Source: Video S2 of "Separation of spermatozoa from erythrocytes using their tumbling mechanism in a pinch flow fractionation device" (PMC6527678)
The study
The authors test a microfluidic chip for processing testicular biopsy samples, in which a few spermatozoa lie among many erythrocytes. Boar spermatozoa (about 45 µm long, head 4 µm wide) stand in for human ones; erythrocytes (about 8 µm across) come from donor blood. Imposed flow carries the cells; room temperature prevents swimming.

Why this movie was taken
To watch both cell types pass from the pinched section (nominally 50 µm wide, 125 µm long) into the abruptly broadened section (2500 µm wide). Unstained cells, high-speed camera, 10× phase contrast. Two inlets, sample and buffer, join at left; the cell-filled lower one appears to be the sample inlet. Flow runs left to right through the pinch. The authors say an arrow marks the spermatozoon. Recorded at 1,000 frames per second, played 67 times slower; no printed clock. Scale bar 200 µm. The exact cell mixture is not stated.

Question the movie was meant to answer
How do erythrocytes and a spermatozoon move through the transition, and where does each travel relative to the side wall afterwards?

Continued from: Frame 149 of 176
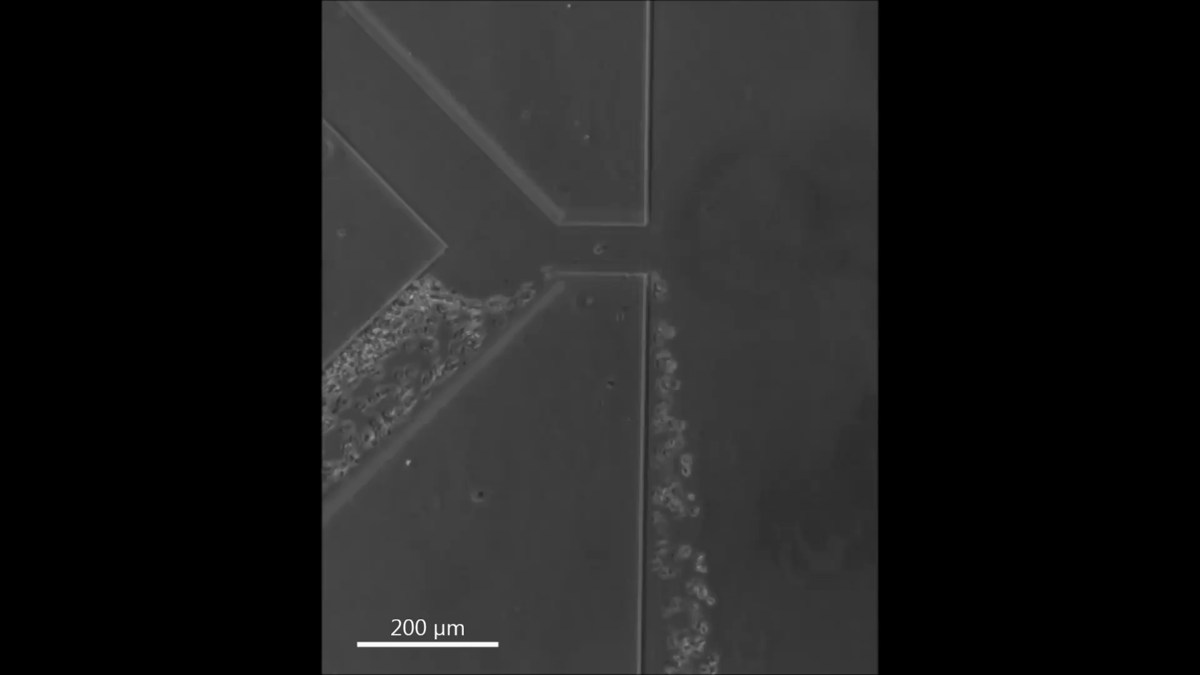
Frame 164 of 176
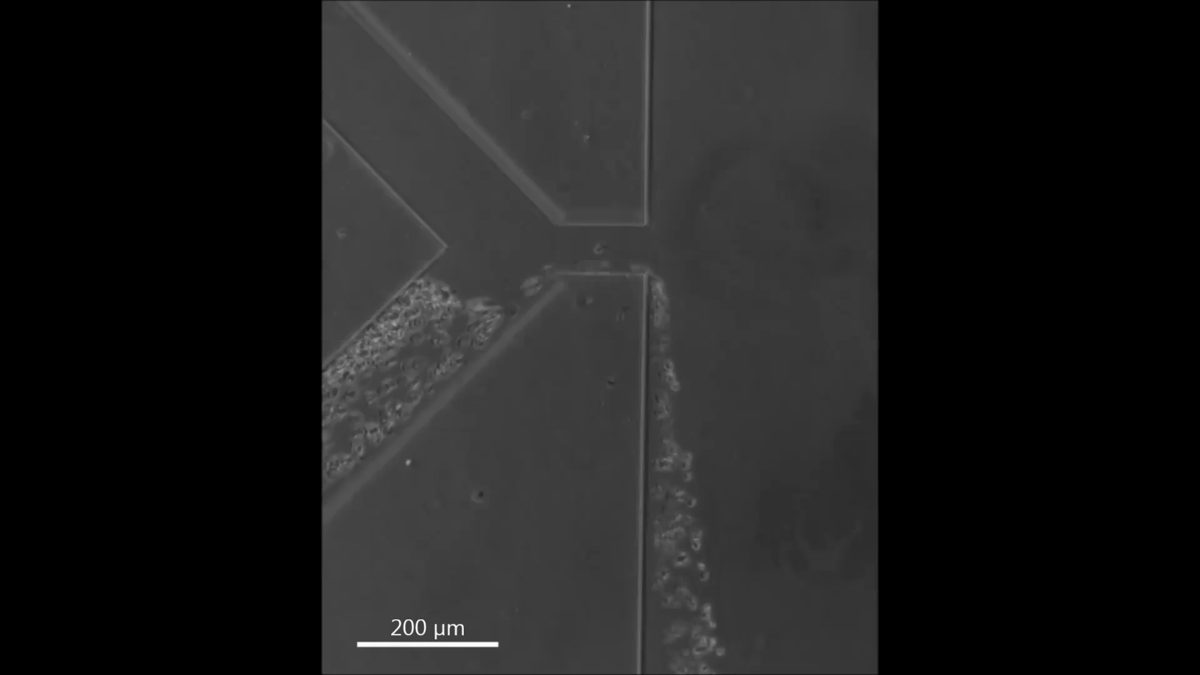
Steady laminar flow keeps sending each new erythrocyte packet along the same set of paths. The touching, ring-like pair I followed before remains together and drifts from about 60 to 75 µm off the side wall, but covers only about 105–110 µm in fifteen frames, near 14 µm per millisecond against 17–18 earlier. Their prolonged contact favours light adhesion or a shared streamline over a chance overlap. Although different cells now occupy the band, its outer edge at matched distances is almost unchanged, ending near 105–115 µm at the limit of view.

A slanted strand about 45 µm long leaves the pinch and advances roughly 100 µm between frames 157 and 164, while an inner cell ahead covers about 40 µm. Its length suits a spermatozoon, but it looks beaded and stays 25–40 µm from the wall, so it is more probably several erythrocytes in file.

Streaks cross the pinch 10–15 µm from its sample-side wall, and another small packet breaks from the inlet crowd behind them.

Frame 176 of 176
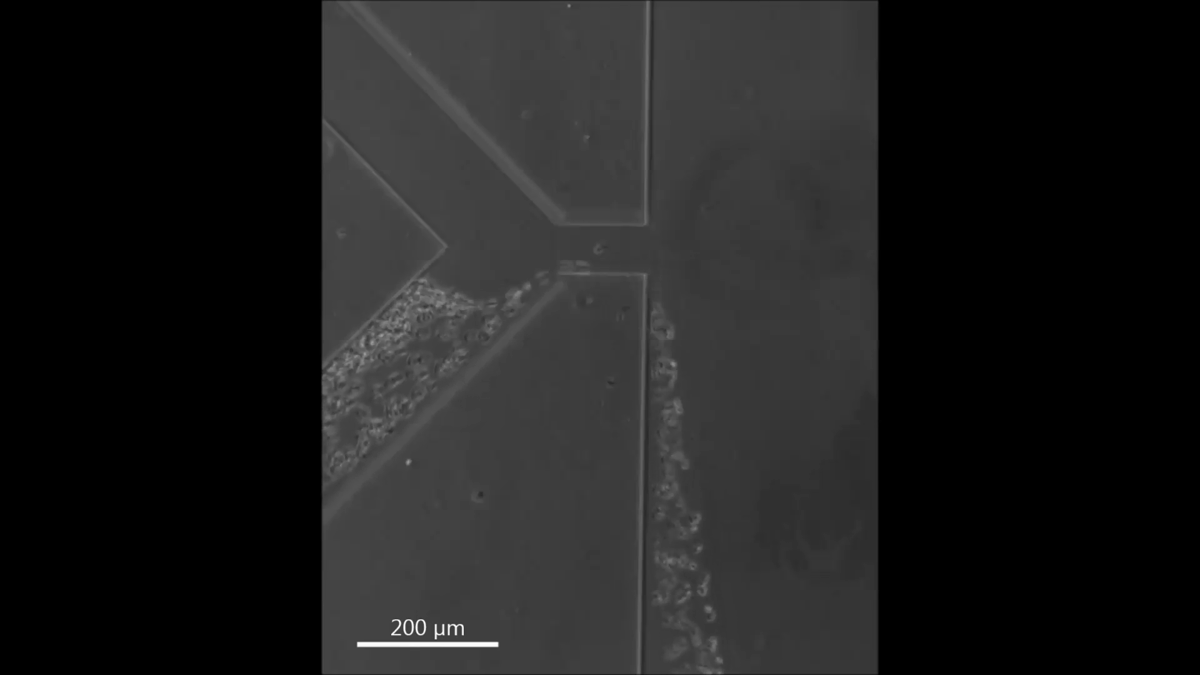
Flow keeps delivering erythrocytes in pulses until the recording ends, each pulse stretched on entering the pinch and repacked after it. The pinch is nearly empty around frame 172 while a new packet is drawn from the inlet crowd; by frame 176 its leaders enter as two rows of streaks roughly 7–15 µm off the sample-side wall, and its tail splits into oval bodies. Two rows support a sample layer thicker than one cell.

Past the exit, the slanted strand's leading end advances about 105–110 µm and drifts to roughly 55 µm from the side wall, while an inner group near 30–35 µm covers only about 35 µm. The strand merges with its neighbours and shows no flagellum, so it still reads as erythrocytes.

The band's outer edge again ends near 115 µm, with no cell near the arrow's last position at 155 µm. The movie therefore suggests the spermatozoon travelled farther out than erythrocytes, but one marked, poorly resolved cell cannot establish why or how reliably.

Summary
Passive erythrocytes and a spermatozoon are carried by laminar flow. Buffer confines the sample layer near one wall of the pinch, and the diverging stream beyond it magnifies small differences in streamline. Each 1 ms image fills two frames, so the movie covers roughly 0.09 s. Erythrocytes leave the crowded inlet in irregular packets throughout, cross the pinch in about 2 ms at roughly 60 µm/ms (for example frames 31–37, 61–67, 93–99 and 122), and round the exit corner. They then slow several-fold and pack together. From frame 61 onward, erythrocytes farther from the side wall repeatedly overtake inner ones, as expected from wall shear. Their band widens along its path, but its outer edge stays nearly constant at matched distances, ending about 105–115 µm from the wall. The arrow follows the presumed spermatozoon for about 45 ms (frames 23–114), slowing from 40–50 to below 10 µm/ms while drifting outward to about 150 µm. A small body travels just ahead of its tip: a brief fleck at frame 29, then faint from about frame 65 and clearest in frames 79–89. The flagellum is never resolved.

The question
The movie largely answers where each cell type goes. Erythrocytes stay close to the pinch wall, round the corner, then keep within a stable, widening band (frames 17–176). The marked cell travels outside it. Its body lies about 57 µm from the side wall at frame 29, where erythrocytes reach about 45 µm, and about 120–130 µm at frames 79–89, some 20 µm beyond the outermost erythrocyte seen at the same distance past the exit at any time in the movie. From about frame 31 it also outruns the erythrocytes just inside it, as expected for faster liquid farther out. This agrees with the authors' description, but it is one cell, identified by their arrow. How it got there is not shown: its orientation and rotation are unresolved. In the authors' movie of spermatozoa alone, a cell turns over in the pinch with its flagellum toward the wall and its head held off it, so rotation keeping the cell's centre from the wall is the likely reason. Their third movie is described as having slight overlap between the two cell types, so the separation need not be complete.

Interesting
Erythrocytes leave the inlet in packets separated by gaps, and one touching pair stays together through frames 138–164, about 14 ms. Crowding or weak adhesion may release cells in clumps. The pulsing is clear, but its cause is uncertain. Dilution and suspension media that promote or prevent aggregation would test this.

Erythrocyte centres ride about 7–15 µm from the pinch wall, sometimes in two rows (frames 37, 99 and 176), so many exceed a disc's 4 µm radius. A thick sample layer is likely. Deformability-driven lift moves soft cells away from walls in other channels [PMC4179788], but a 2 ms transit leaves little time for it. I am moderately sure of the offset, since the wall's edge is uncertain by a few micrometres, and unsure of lift. Rigid, glutaraldehyde-fixed erythrocytes at several buffer-to-sample ratios would separate these.

Erythrocytes appear as streaks in the pinch and rounder or ring-like bodies afterwards. They may turn edge-on or stretch, then recover within milliseconds. Confidence in real deformation is low, because a cell moving 60 µm/ms can blur substantially. Microsecond exposures at higher magnification, comparing fresh with fixed cells, would separate rotation, stretching and blur.

